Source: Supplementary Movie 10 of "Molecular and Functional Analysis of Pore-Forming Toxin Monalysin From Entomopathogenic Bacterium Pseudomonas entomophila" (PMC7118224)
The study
The authors purify the toxin Monalysin from the insect-pathogenic bacterium P. entomophila, cleave it with trypsin to its active form, and study its toxicity, its pores in artificial membranes, and its structure and motion by high-speed atomic force microscopy (HS-AFM).

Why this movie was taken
It is part of the tests of how active-Monalysin interacts with lipid membranes of different shape. A liposome (DOPC:DOPS:biotin-cap-DOPE, 7:2:1 w/w) with active-Monalysin is imaged on a mica surface in solution, at room temperature. There are no cells and no fluorescence: colour is height, 0–15 nm, brighter meaning higher. Single panel, 200 × 200 nm (80 × 80 pixels scanned), 200 ms per scan, played at 10 frames/s. The file opens on a text title card; a clock in seconds is printed at top right, reading 30.0 s in the last frame. There is no scale bar.

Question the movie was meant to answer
Where are the toxin molecules relative to the liposome, and how, if at all, do the molecules and the liposome change over time?

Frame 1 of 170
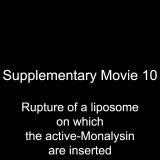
The system is a two-part model of toxin attack: a closed lipid bilayer, the liposome, and active-Monalysin, the pore-forming toxin that *P. entomophila* uses against the insect gut. From other work, Monalysin is a β-barrel toxin made as an inactive pro-form, in which two nine-subunit discs stack face to face. Protease cleavage, done here with trypsin, frees nonameric rings that can push a membrane-spanning barrel through the bilayer. In a gut cell such pores would let ions and water leak across the membrane. Here there are no receptors, cytoskeleton or repair machinery, so any change must come from lipid, toxin, the mica support or the scanning tip.

The liposome's curved surface and rim offer the toxin differently packed and strained lipid than a flat sheet does, so the experiment asks where the rings sit and whether the membrane around them stays stable. Height is the readout: a single bilayer is about 4–5 nm thick, so an intact vesicle should stand well above a collapsed patch.

This frame is only the title card, so the state of liposome and toxin cannot yet be judged. It announces rupture of a liposome with inserted Monalysin; that is the authors' interpretation, still to be checked against the scans.

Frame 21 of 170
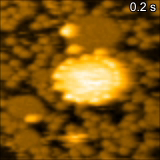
The liposome is still closed at the first scan (0.2 s), lying on mica as a flattened dome about 95 × 65 nm across. Its top stands roughly 13 nm above bare mica, about three times the 4–4.5 nm of a single bilayer and consistent with two stacked membranes around some trapped fluid.

Active-Monalysin is probably what forms the bead-like bumps around its margin, spaced roughly 12 nm apart, while the crown shows no clear particles. Strongly bent lipid at the rim may expose packing defects that favour toxin binding. Alternatively, toxin on the soft, streaky crown may move too fast to resolve. Bumps alone cannot prove that a barrel spans the membrane.

The smooth, low plateaus nearby are probably single-bilayer patches, and several taller particles sit at their edges, again at lipid boundaries. Small particles crowding the surrounding mica are about 4 nm tall, close to active-Monalysin adsorbed alone on mica in the authors' companion movie, so they are probably adsorbed toxin. Rupture has not occurred, so this is the baseline.

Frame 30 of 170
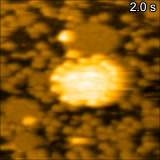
The liposome stays closed over these 1.8 s. Its outline keeps its size and its crown stays near the top of the height scale, so if pores are already open, they have not collapsed it. The brighter crown flickers from scan to scan and is not evidence of swelling.

The beads on the rim, probably Monalysin, keep nearly the same order and spacing through successive scans. A protein diffusing freely in fluid lipid would cover far more than one bead spacing in this time, so the beads are probably held by crowding against neighbours, by the strongly curved lipid, or by the nearby mica. The tall particles at the edges of the flat patches also stay put.

By contrast, one particle on the mica below the liposome shifts by about 10 nm, almost vanishes around 1.0 s and then reappears as a streak. It is probably weakly held and moving during the scan, perhaps nudged by the tip. The small shared shift of the liposome and patches looks like drift.

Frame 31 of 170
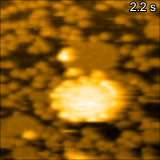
The liposome remains closed and probably has not moved on the mica. Liposome, flat patches and surrounding adsorbed particles all shift together by about 20 nm in one scan, so this is a displacement of the scanned area. The shift is slightly larger for the upper patch than for the lower one, so the liposome's slight flattening is probably distortion during the scan, not loss of volume or deflation.

The rim particles, probably Monalysin, travel with the liposome and largely keep their order, which supports stable attachment over this interval. One between the rim and the upper patch looks more separate, but that is too small a change to call detachment.

The loosely held particle below the liposome reappears where the common shift predicts, now broader and brighter. A brief streak closer to the liposome may be another weakly bound molecule caught for only a line or two. Neither shows insertion or rupture.

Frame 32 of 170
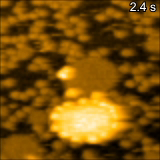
The liposome stays closed and keeps its ring of probable Monalysin particles, so nothing here yet points to rupture. Liposome, flat patches and surrounding particles again shift together, by about 18 nm at the top of the field and 25 nm around the liposome. This uneven displacement stretches the upper patch back toward a rounder shape, which supports the earlier view that its flattening came from movement during the scan and not from lipid loss.

The rim particles keep their order and now look more distinct, especially on the side where they had merged into an arc. They probably did not newly arrive or insert: the crown's brightest area has narrowed, so the beads stand out better against it. That could reflect a slightly lower soft membrane or changed tip tracking, and it is within the crown's scan-to-scan flicker.

The brief streak below the liposome does not recur at its shifted position, consistent with a weakly held molecule that has moved or left. The larger loose particle is now outside the scanned area.

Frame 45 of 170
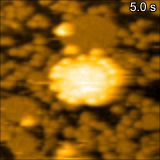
The liposome withstands the bound toxin for this further 2.6 s: it stays closed, with no gap in its margin, no spreading lipid and no fall of the crown toward single-bilayer height. The crown's streaks brighten and fade between scans, so they suggest a soft membrane under the tip, not steady swelling.

The rim particles, probably Monalysin, keep their neighbours throughout, including the pair flanking a small notch on the side away from the upper patch. This strengthens the case for a held or crowded ring. It cannot show whether barrels are inserted or pores open, since leakage need not change the outline.

The liposome's apparent lengthening, most marked at 3.8 and 4.8 s, accompanies changes in the neighbouring patch as the scanned area shifts, so it is probably distortion. When the field is steady its short axis stays within a few nanometres of the starting 65 nm.

Tall particles remain attached at the patch edges. The one now visible below the liposome may be the loose particle returning to view, but its identity is uncertain.

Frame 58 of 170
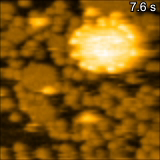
The liposome keeps its trapped volume and closed outline for another 2.6 s despite the bound toxin. Its crown stays high, and no lipid spreads from its margin.

The rim particles, probably Monalysin, still keep their order. Some near the upper patch merge into a bright arc at 5.4 s but are separate again at 5.8 s, so they had not fused. On the streaked side, one gap between beads looks wider, perhaps 20 nm instead of 12. That could be a local rearrangement, but blur and scan stretching leave it uncertain. The large displacements at 7.4 and 7.6 s are shared by liposome, patches and mica particles.

The tall particle below the liposome stays within about 5 nm of its place relative to the lower patch, whether or not it is the earlier loose one. By contrast, a tall particle appears at 7.4 s on mica about 20 nm from the liposome's rim, where only low particles lay before. By 7.6 s, if it is the same one, it has moved about 20 nm farther from the liposome. It may be toxin landing from solution or relocating, possibly pushed by the tip; no rim bead is seen to leave.

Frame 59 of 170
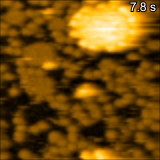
The liposome still holds its shape under the attached toxin. Its crown remains tall and no lipid spreads from its margin. Liposome, flat patches and mica particles shift together by about 25–30 nm, so the scanned area has moved and the liposome's shortening is probably stretch or compression of the scan, not deflation.

The rim particles, probably Monalysin, keep their order despite blur, and the tall particle below the liposome remains held among its neighbours.

The tall particle that appeared away from the liposome at 7.4 s behaves differently. If the thinner, fainter streak now seen is the same particle, it has moved about 14 nm relative to its surroundings, partly back toward the liposome, as expected for weakly adsorbed toxin that the tip can push.

A tall object at the lower edge has come into view with the shift. It could be another vesicle or a protein cluster, and is not evidence of new assembly.

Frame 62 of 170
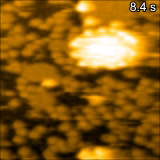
The liposome is still withstanding the attached toxin: its crown stays high, its margin closed, and the probable Monalysin beads keep their order. Its shortening at 8.4 s matches compression of the flat patch beside it, so it reflects scan distortion, not deflation. The crown looks taller, but at 8.4 s the mica and patches brighten too, so swelling is not shown.

The clearest change is in the tall particle below the liposome. It narrows and changes shape, and by 8.4 s it has moved roughly 15 nm away from the lower patch, leaving bare mica near its former place. It is probably a weakly adsorbed toxin cluster or lipid–protein fragment pushed or rotated by the tip. The loose particle seen as a thin streak at 7.8 s is no longer evident.

More of the object at the lower edge came into view at 8.0–8.2 s. Its high dome and beaded margin favour a second, smaller vesicle carrying toxin, although a protein cluster remains possible.

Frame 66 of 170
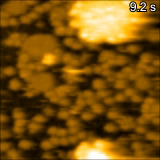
The liposome remains intact with its probable Monalysin ring. Through 9.0 s its margin is closed, and the paired beads flanking the small notch keep their places to 9.2 s, when the far side leaves the scanned area. Its crown looks lower than at 8.4 s, but the mica darkens too and no lipid spreads, so fluid loss is not shown. The rounder outline at 8.6–9.0 s, shared by the lower patch, is recovery from scan compression.

The loose particle below the liposome is the mobile component. Judged against the tall particle fixed on the lower patch, it moves roughly 30 nm toward that patch between 8.6 and 9.0 s, breaking into streaks on the way, then shifts about 20 nm again by 9.2 s. Such back-and-forth hops suggest weak adsorption, by thermal motion or tip pushing, though I assume it is one particle throughout.

The object at the lower edge returns with a dome as tall as the liposome and a beaded rim, strengthening the case for a second toxin-decorated vesicle.

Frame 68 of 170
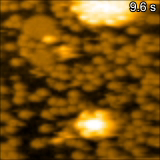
The smaller object now comes wholly into view and is probably a second closed vesicle, about 50 × 35 nm in these vertically compressed scans. Its dome reaches the top of the height scale, at least as high as the large liposome despite its narrower base, so a flat bilayer patch is excluded. About five or six lobes, probably Monalysin, ring its margin at both 9.4 and 9.6 s. Rim attachment therefore appears on two vesicles, supporting a preference for curved edges or the contact zone with mica, although toxin on the crown could still be missed.

The large liposome's visible near side remains closed with its beads in order; its far side lies outside the scan, so its integrity there cannot be judged.

The loose particle stays between 9.2 and 9.4 s, then moves roughly 8 nm closer to the lower patch, still streaked and weakly held. A taller, smeared feature appears beside the small vesicle only at 9.6 s. It could be mobile toxin or lipid, but one scan cannot establish shedding.

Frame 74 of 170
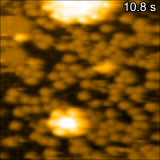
Both vesicles remain closed, while loosely held material on the mica changes place rapidly. The small vesicle keeps its high dome, footprint of roughly 50 × 35 nm and beaded rim. One probable Monalysin bead shifts a few nanometres between 10.0 and 10.6 s and is back by 10.8 s. That could be bead wobble or uneven scanning, but not loss of toxin. The large liposome's visible margin keeps its beads, and its sideways shift is shared by all its surroundings.

The loose particle beside the lower patch has gone by 9.8 s, leaving more mica bare. A tall particle appears about 80 nm away at 10.0 s, moves roughly 14 nm by 10.2 s, then stays within about 10 nm. It may be the same particle after desorbing and rebinding or being pushed by the tip, but the track is broken.

The smear beside the small vesicle recurs, narrower, at 9.8 s and is gone by 10.0 s. It was therefore transient and could equally have supplied that tall particle; the vesicle shows no matching loss.

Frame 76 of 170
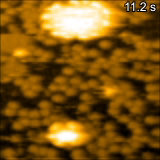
The large liposome is still closed, and its far side, hidden since 9.2 s, is now almost wholly back in view at 11.2 s. Beads, probably Monalysin, line nearly all of that rim and the crown remains tall, so the missing side had not collapsed while out of sight. The bound ring and the membrane have therefore coexisted for more than 11 s.

The small vesicle also keeps its dome and beads. Its slight shortening and blurred lower rim at 11.2 s probably reflect scan distortion, because a mica particle on the same scan lines flattens too.

The tall particle on the mica is again the mobile part. Relative to held neighbours it spreads and shifts roughly 10 nm sideways by 11.0 s, then moves about 14 nm toward the small vesicle by 11.2 s and looks more compact. Low, streaked material near it disappears, baring mica. Both fit weak adsorption, with thermal motion or the tip as the driver; the vesicle has not captured the particle.

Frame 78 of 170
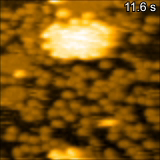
The large liposome is still closed, and its whole outline can now be followed again with the near edge of the upper lipid patch beside it. The two tall particles at that patch edge, last visible before 9.2 s, are back near the rim beads, so this probable Monalysin appears to have stayed at the lipid boundaries while out of view. The crown looks somewhat lower at 11.6 s than at 11.2 s, yet it stays far above the single-bilayer patches and no lipid spreads. That is within its earlier flicker, so fluid loss is not shown. The short axis, about 50 nm, is measured while the scanned area is moving and is not a reliable sign of deflation.

The loose particle remains mobile: relative to held neighbours it moves about 8 nm sideways by 11.4 s, then about 13 nm obliquely by 11.6 s, drawn out into a streak. Such short hops suggest weak tethering to the mica, with thermal motion or tip pushing as the driver.

The small vesicle shows only its beaded near edge, so its integrity cannot be judged.

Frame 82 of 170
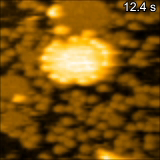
The liposome regains its fuller shape as the scanned area shifts, supporting distortion, not fluid loss, behind the short 50 nm axis at 11.6 s. By 12.4 s that axis is about 62 nm, the long axis is still near 95 nm and the margin is closed. The crown brightens at 12.2 s and dims at 12.4 s, within its usual flicker.

The probable Monalysin ring is unusually clear at 12.4 s. Two beads on the streaked side lie slightly inside the sloping margin, suggesting toxin on the membrane's shoulder, although delayed tip tracking could broaden that slope. A gap of about 20 nm beside them may be the wider one noted earlier.

Three tall particles now ring the near edge of the upper patch while its interior stays smooth, so visible toxin still favours lipid boundaries. The loose particle stays within about 8 nm of its place but changes from compact to elongated, probably wobbling on a weak attachment. It is cut by the scan edge at 12.4 s, and the small vesicle is out of view.

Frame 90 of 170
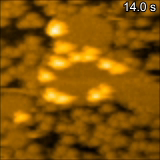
The liposome ruptures during the 13.6 s scan and loses its trapped volume within a fraction of a second. That scan probably runs from the side away from the upper patch toward it, because each displacement of the field shows first at the patch end. Its first part still finds the tall, closed dome. Over the middle of the liposome, for about 25 ms, the membrane streaks sideways and rears higher than the old crown on the side opposite the later spill. The last part already finds the far rim beads standing over low lipid. The tip was therefore crossing the liposome when it failed, so tip force is a credible trigger, though toxin pores or strained lipid could have weakened it. No deflation came first, and brief streaks at the rim at 13.0 s resemble earlier harmless ones.

By 13.8 s the enclosed area matches the single-bilayer patches and a flat sheet reaches the edge of the field on the streaked side, over mica previously covered with small particles. Adhesion to mica probably pulled the opened membrane flat.

Most of the remaining probable Monalysin still marks the old rim, singly or in clusters, and stands about 6–7 nm above the sheet. This supports anchoring near the vesicle–mica contact line. Only 10 or 11 beads are resolved, with a wide gap where lipid escaped, so some were probably carried off or merged, though a tip made blunter by the rupture also broadens the mica particles. An extra particle beside the gap at 14.0 s shows that rearrangement continues.

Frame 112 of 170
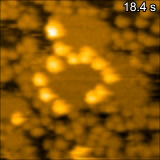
The collapsed membrane relaxes as a fluid sheet while most of its probable Monalysin stays bound. From 14.0 to 18.4 s, the far end of the spilled lobe, which first ran to the edge of the field, retracts by at least 15 nm while the lobe widens toward the upper patch. This is probably edge tension rounding the bilayer.

One particle at the gap where lipid escaped is the most mobile. If it is a single particle, it wanders roughly 15 to 35 nm from the nearest rim bead, often hopping about 10 nm between scans. It crosses onto the sheet by 17.0 s, returns to the sheet's margin by 17.6 s and is back in the gap, apparently two-lobed, at 18.4 s. This back-and-forth suggests hindered diffusion or tip pushing after losing its crowded rim contacts; the second lobe could be another molecule or a hop during scanning.

Elsewhere, two touching beads separate from about 14 to 22 nm by 16.2 s and stay apart, while the pair beside the gap remains together. Rim anchoring is therefore strong but uneven. The tall object newly visible on the mica at 18.4 s is unidentified.

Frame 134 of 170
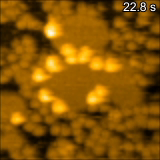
The spilled lipid keeps rounding up slowly while its probable Monalysin continues to rearrange along the lipid edges. The lobe's far end pulls back by a further 8 nm or so, less than half as fast as before, as expected when edge tension relaxes an already rounder sheet.

The particle that wandered in the escape gap first settles against the nearest rim bead, about 15 nm away, at 18.6–19.0 s. It is about 28 nm out on the sheet in the single scan at 19.2 s, then back by 19.4 s, and it stays within about 15–20 nm through 22.8 s. It was probably recaptured by protein contacts or by the boundary between the sheet and the upper patch, which weakens tip pushing as the sole explanation for its movement.

One bead at the edge of the upper patch stays put until 21.4 s, then hops about 8 nm in one scan, by 21.6 s, and joins a tight cluster. On the side opposite the escape gap, two beads spread from about 21 to 27 nm by 20.6 s. Monalysin is therefore attached but not locked in a ring; whether it spans the bilayer remains unknown.

The tall object at the lower scan edge is gone by 19.6 s, leaving lower material. It may have moved away or collapsed.

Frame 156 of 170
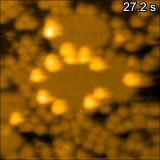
The freed Monalysin particle now crosses the collapsed membrane and settles at its outer edge, while the other probable Monalysin stays near the old rim. If it is one particle throughout, it first swings around its neighbouring bead into the escape gap by 23.6 s, about 13 nm away. It then jumps about 28 nm across the sheet in one scan, drops back slightly at 24.0 s and reaches the spilled lobe's far margin by 24.4 s. There it stays about 45 nm from that bead through 27.2 s, so its earlier hold beside the bead was only temporary.

This jump followed by a pause suggests release from protein contacts, movement over the lipid and trapping at the bilayer edge, where bent or exposed lipid may bind toxin better. Tip pushing could have driven the jump, and contact with mica could have stopped it.

The lobe's lower corner pulls back by about 10–14 nm, consistent with continued rounding by edge tension, but the margin at the particle does not follow. The lobe comes to point toward it, so the particle may be pinning the edge. The remaining rim beads shift only slightly and show no new rearrangement.

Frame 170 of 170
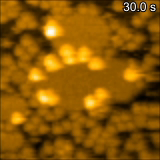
The membrane ends as a collapsed bilayer sheet with toxin still at its boundaries, and two probable Monalysin beads opposite the escape gap now draw together. They stay about 20 nm apart until 28.8 s, then close to roughly 13 nm by 29.2 s, mainly because the bead farther from the upper patch slides toward its neighbour, and at 30.0 s they are no longer resolved as two. This reverses their earlier spread and restores about the original bead spacing, so they are probably touching again. Diffusion followed by protein contact could explain it, as could tension along the lipid edge; the tip is less likely but possible.

The freed particle shifts only about 6 nm along the lobe's outer margin, which supports trapping there. The lobe's lower edge has stopped retracting, and the sheet bulges slightly outward on the side of the particle nearer the upper patch, so only small edge adjustments remain.

Over 30 s, the probable toxin favoured the liposome's rim, and most stayed near it after rupture. The scans do not show whether pores, strain or scanning caused the tear.

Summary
Trypsin-activated Monalysin decorates a closed liposome as probable rim beads, and the membrane tolerates them until it suddenly fails. From 0.2 to 13.4 s the liposome, about 95 × 65 nm, keeps its crown roughly 13 nm above mica, and beads roughly 12 nm apart keep their order. Apparent shape changes mostly follow scan displacement. A smaller vesicle, fully visible at 9.4–9.6 s, is beaded too, while loose particles hop over the mica.

During the single scan at 13.6 s the liposome ruptures as the tip crosses it. Its trapped volume is lost, and by 13.8 s lipid has spread over mica on one side as a sheet of single-bilayer height. The sheet then relaxes, its lobe retracting at least 15 nm by 18.4 s and about 35 nm or more by 27 s, probably through edge tension. Most remaining beads still outline the old rim. One freed particle wanders in the escape gap, pauses beside a rim bead, then crosses to the sheet's far margin by 24.4 s and stays near there. Two separated beads close from about 20 to 13 nm by 29.2 s.

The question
Partly. The movie clearly places resolved particles at lipid boundaries: the liposome rim (frames 45 and 82), the small vesicle's margin (frame 68) and flat-patch edges. Toxin moving quickly on the soft crown could be missed. It also clearly shows that the beads stay ordered before rupture, that the liposome collapses within one 0.2 s scan (frame 88), and that most remaining beads stay near the old rim while a few rearrange (frames 90–170). It does not show insertion, open pores or subunit structure, because the beads lack resolved rings and the scans do not measure leakage. Nor does it show what caused the tear. The tip was over the liposome at that moment, but it spends about a third of every scan there, so the coincidence is weak evidence, and there is no toxin-free liposome for comparison.

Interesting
1. The lipid escaped on the side where a bead gap of about 20 nm had appeared earlier. Wider spacing may mark weaker membrane. Confidence is low: this is one event, that side is also streaked by the tip, and the disturbed scan lines do not show where the tear began. Map gaps before rupture in many liposomes, varying tip force and scan direction, with toxin-free controls.

2. The spilled, initially bead-free lobe retracted while the bead-lined rim largely held its place. After the freed particle reached the lobe's margin, the lower edge pulled back a further 10 nm or so while the lobe pointed toward the particle. Monalysin may lower edge tension or pin bilayer edges to mica. Another pore-forming toxin, listeriolysin O, lowers edge tension and dissolves membranes from their borders, whereas lysenin does not (PMC4841516); no such dissolving is seen here, which fits pinning better. Confidence is moderate for the difference, low for the cause. Compare edge relaxation with and without toxin, on mica and on a cushioned support.

3. The freed particle crossed about 28 nm between two scans 0.2 s apart, then stayed near the edge. Read as diffusion, even this largest jump implies only about 0.001 µm²/s, far slower than typical proteins in fluid membranes. Drag from mica or protein contacts is possible. Confidence is low because its identity is inferred between scans. Track labelled toxin faster, on cushioned bilayers, at several tip forces.

